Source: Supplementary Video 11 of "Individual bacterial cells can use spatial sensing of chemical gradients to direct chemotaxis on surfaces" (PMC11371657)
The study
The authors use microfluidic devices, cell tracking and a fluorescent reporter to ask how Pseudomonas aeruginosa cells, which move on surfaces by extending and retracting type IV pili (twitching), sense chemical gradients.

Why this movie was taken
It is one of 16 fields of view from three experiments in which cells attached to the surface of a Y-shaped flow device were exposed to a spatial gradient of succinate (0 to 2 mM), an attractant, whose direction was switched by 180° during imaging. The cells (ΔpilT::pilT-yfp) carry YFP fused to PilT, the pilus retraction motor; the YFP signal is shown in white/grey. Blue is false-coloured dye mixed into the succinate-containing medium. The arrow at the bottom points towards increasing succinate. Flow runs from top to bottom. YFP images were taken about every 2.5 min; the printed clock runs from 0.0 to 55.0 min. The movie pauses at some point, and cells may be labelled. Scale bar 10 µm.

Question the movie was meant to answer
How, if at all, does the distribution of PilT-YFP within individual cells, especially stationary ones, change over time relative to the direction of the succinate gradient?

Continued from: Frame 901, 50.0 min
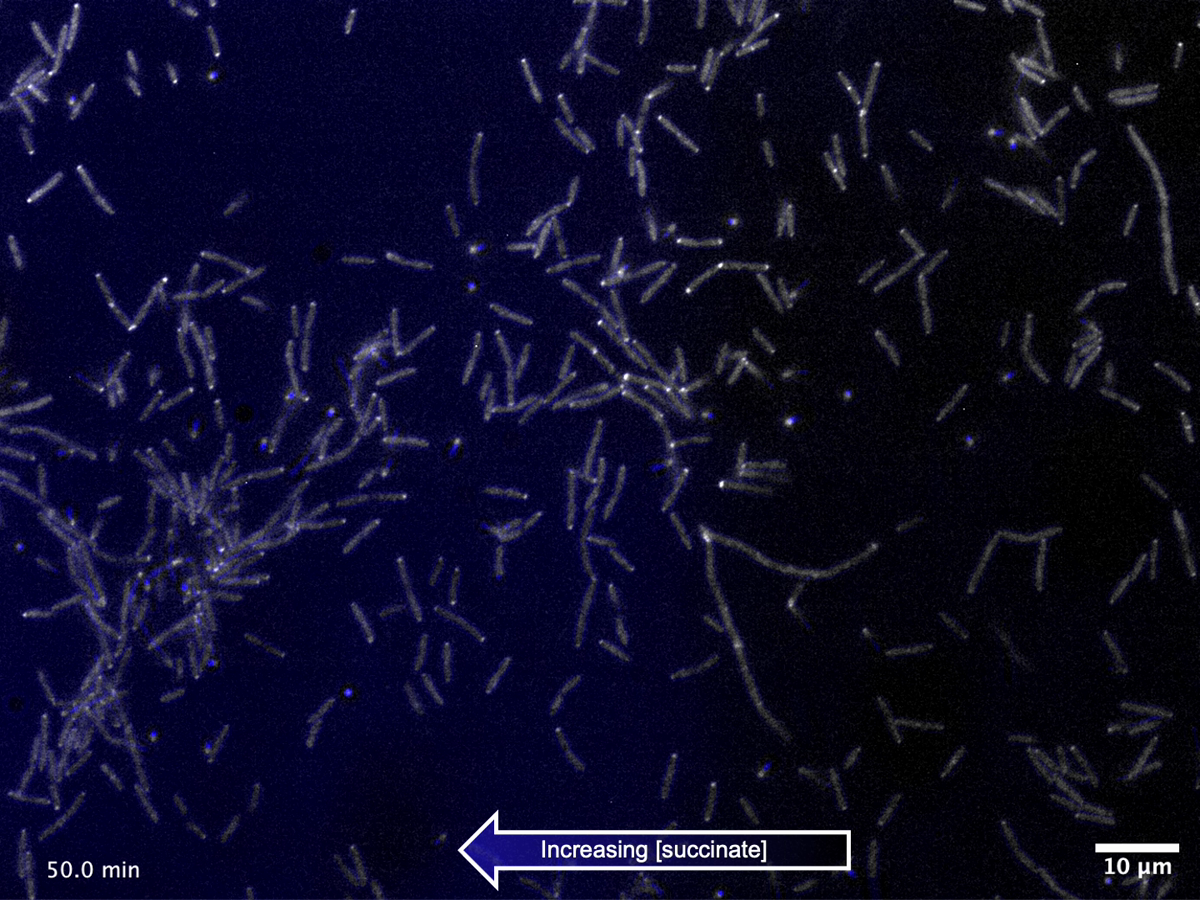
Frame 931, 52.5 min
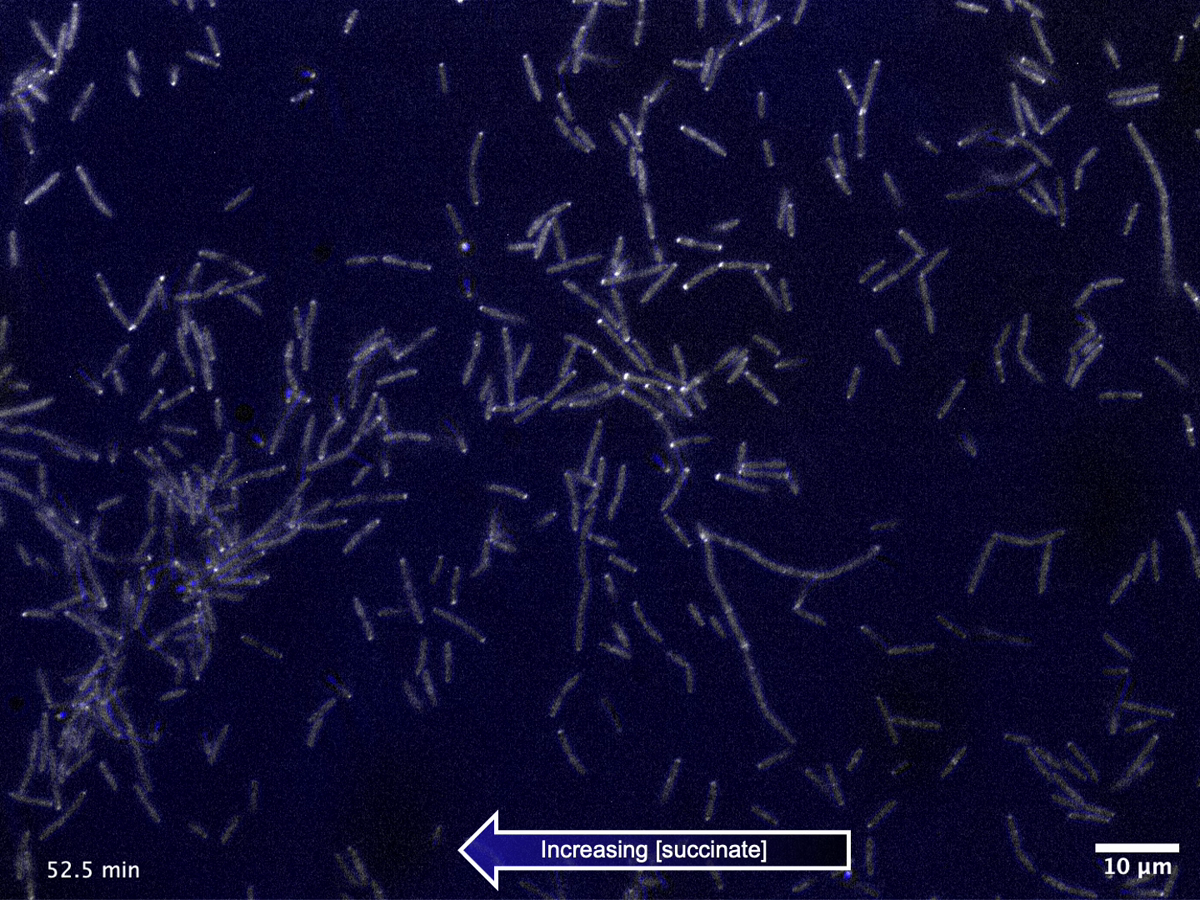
The cells on the formerly poor side are now gaining succinate: dye spreads across most of that half, leaving only a dark patch, so the gradient here is shallower or in transition, probably because the flow shifted. Cells are therefore meeting a rise over time as well as a difference along their bodies, which makes this interval a weak test of spatial sensing.

Several cells that stood on one pole now lie flat or nearly so. On the poorer side, compact spots give way to rods at nearly the same places, and a faint steep rod swings almost level. Flow could have pushed them over, or pili pulled them down. In the stack, a rod marked earlier as bipolar also comes flat and shows a bright focus at its poorer end, so the loss of that focus after the reversal was at least partly tilt.

Stationary cells show no matching PilT shift, and the bent chain keeps its end foci. The rod beside the stack still advances just over 1 µm with its leading pole bright. The marked rod that had been climbing above mid-field now backs about 3 µm downstream and away from the former rich side, by twitching or drag; the fading gradient may have removed its cue, but one cell cannot show that.

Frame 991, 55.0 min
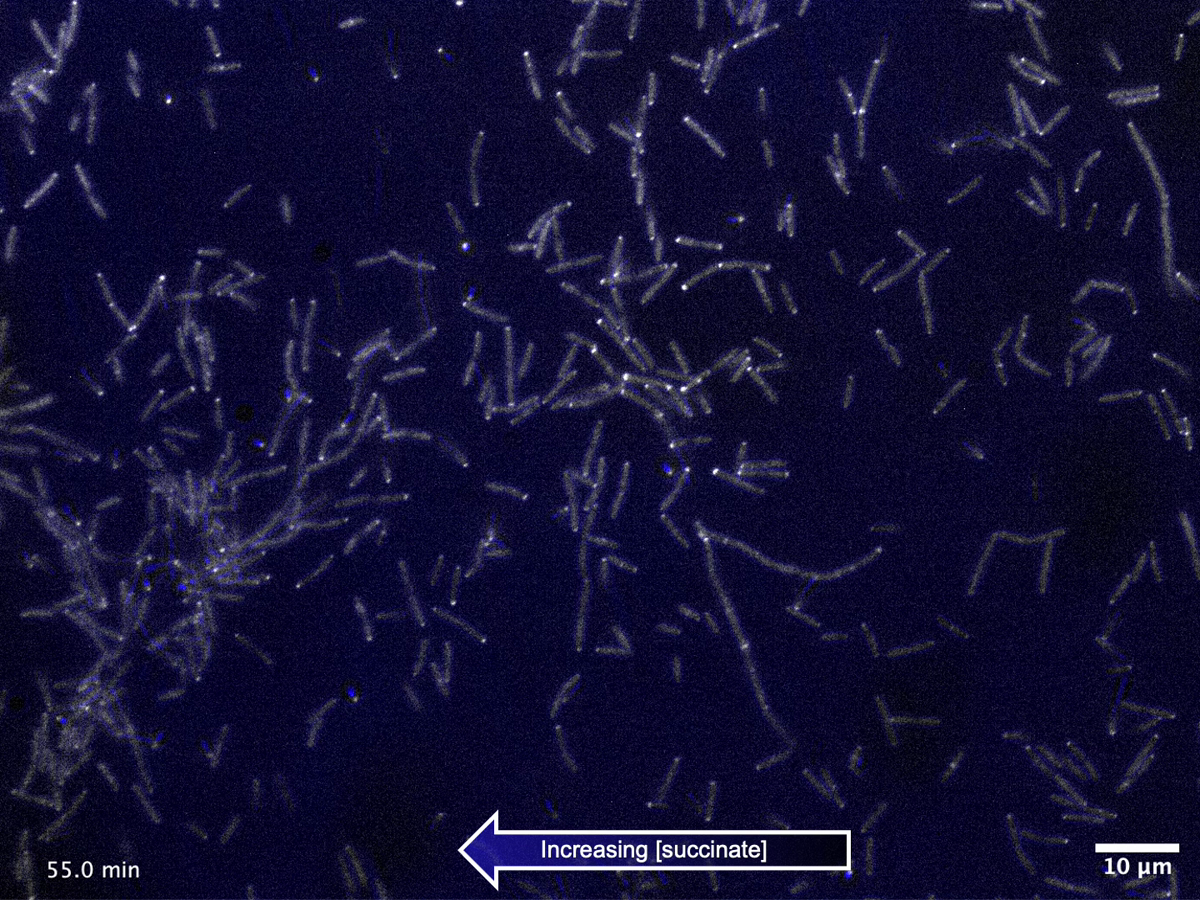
With the gradient nearly flattened, most stationary cells still keep PilT at the same poles, while one may be regaining a lost focus. The two-focus rod at the edge of the central cluster again shows PilT at the pole it had dimmed after the reversal; motors may return once the difference along the cell fades, but this is a single time point and a newly arrived neighbour lies close to that end. A short rod above mid-field retains both foci and the bent chain its end foci. The rod beside the stack has slowed but still shifts well under 1 µm with its leading pole bright.

Tilting also runs the other way: above mid-field, a short flat rod becomes a compact spot near its lower-succinate end, and a rod below the dense cluster does the same beside a neighbour. Each probably stands on one pole, lifted by flow or by pulling at that end, so the earlier flattening was not a one-way response to rising succinate.

Succinate still spreads across most of the poorer side, and I see no collective PilT shift in this interval.

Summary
*Pseudomonas aeruginosa* twitches by extending pili from a pole and pulling them back with the motor PilT, so the pole where PilT gathers can mark a likely direction of travel. From 0 to 22.5 min succinate rose in one direction. Most cells stayed near one spot, pivoted or crept, and kept PilT-YFP at one pole, both, or neither; one rod climbed about 12 µm up the gradient behind its bright pole. At 22.5 min the authors marked seven cells, most likely by their PilT pattern just before reversal, and scored all seven "correct".

The reversed gradient was first seen at 25.0 min. Over about 10 min a minority of cells dimmed at the pole now facing poorer medium, kept or gained PilT at the richer pole, and held that pattern to 45 or 50 min. One marked rod then travelled about 11 µm toward richer succinate by 50 min. Most other cells kept their pattern. By 52.5 min the gradient had nearly flattened. Cells also tilted, landed and left, which changed some focus brightness without motor relocation.

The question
Yes, in some cells. After the reversal a marked rod that crept less than 1 µm lost PilT at its old high-succinate pole and gained it at the new one. A nearly stationary two-focus rod lost about half the signal at its poorer pole and kept the richer one. Neither had shown such a shift in the first 20 min. Because they hardly moved, this fits sensing along the cell body, as reported for PilT in steep gradients (reviewed in PMC12632253), although the switch itself briefly changed concentration over time.

The response is slow and not universal. Among isolated rods lying roughly along the gradient, poles on the first high-succinate side were more often the brighter (112 readings to 65) before the switch, and the other side (59 to 37) from 37.5 to 50 min. These recount the same cells, so the bias is only suggestive. Other marked cells fluctuated or tilted, one regaining its focus when it lay flat. Counts of correct and incorrect shifts across all 16 fields are needed.

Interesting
Long cells elongate without obviously separating. Both arms of the bent chain lengthen by somewhat over a third between 0 and 55 min, and a focus partway along one arm, faint at first, strengthens by 10 min and persists. PilT may hold its end positions through growth and collect at a forming division site. I am sure of the growth but unsure of the focus, which a touching cell could mimic. Membrane and FtsZ labels would test this.

Some cells creep upstream. A line on the poorer side advanced against flow from 25 to 45 min, led by a PilT-bright pole. Flow may align cells so that pili pull upstream. The movement is clear, but its cause is a guess. Varying flow without succinate would test it.

The rod that climbed the first gradient stopped against a neighbour as the gradient reversed. Its leading focus then faded and a new one appeared at its other pole, yet it had hardly moved back by 55 min. Either the reversal or the collision could have triggered the change; in other work surface contact also steers pilus polarity (PMC10519157). Repeating the collision in a steady gradient would separate the two.

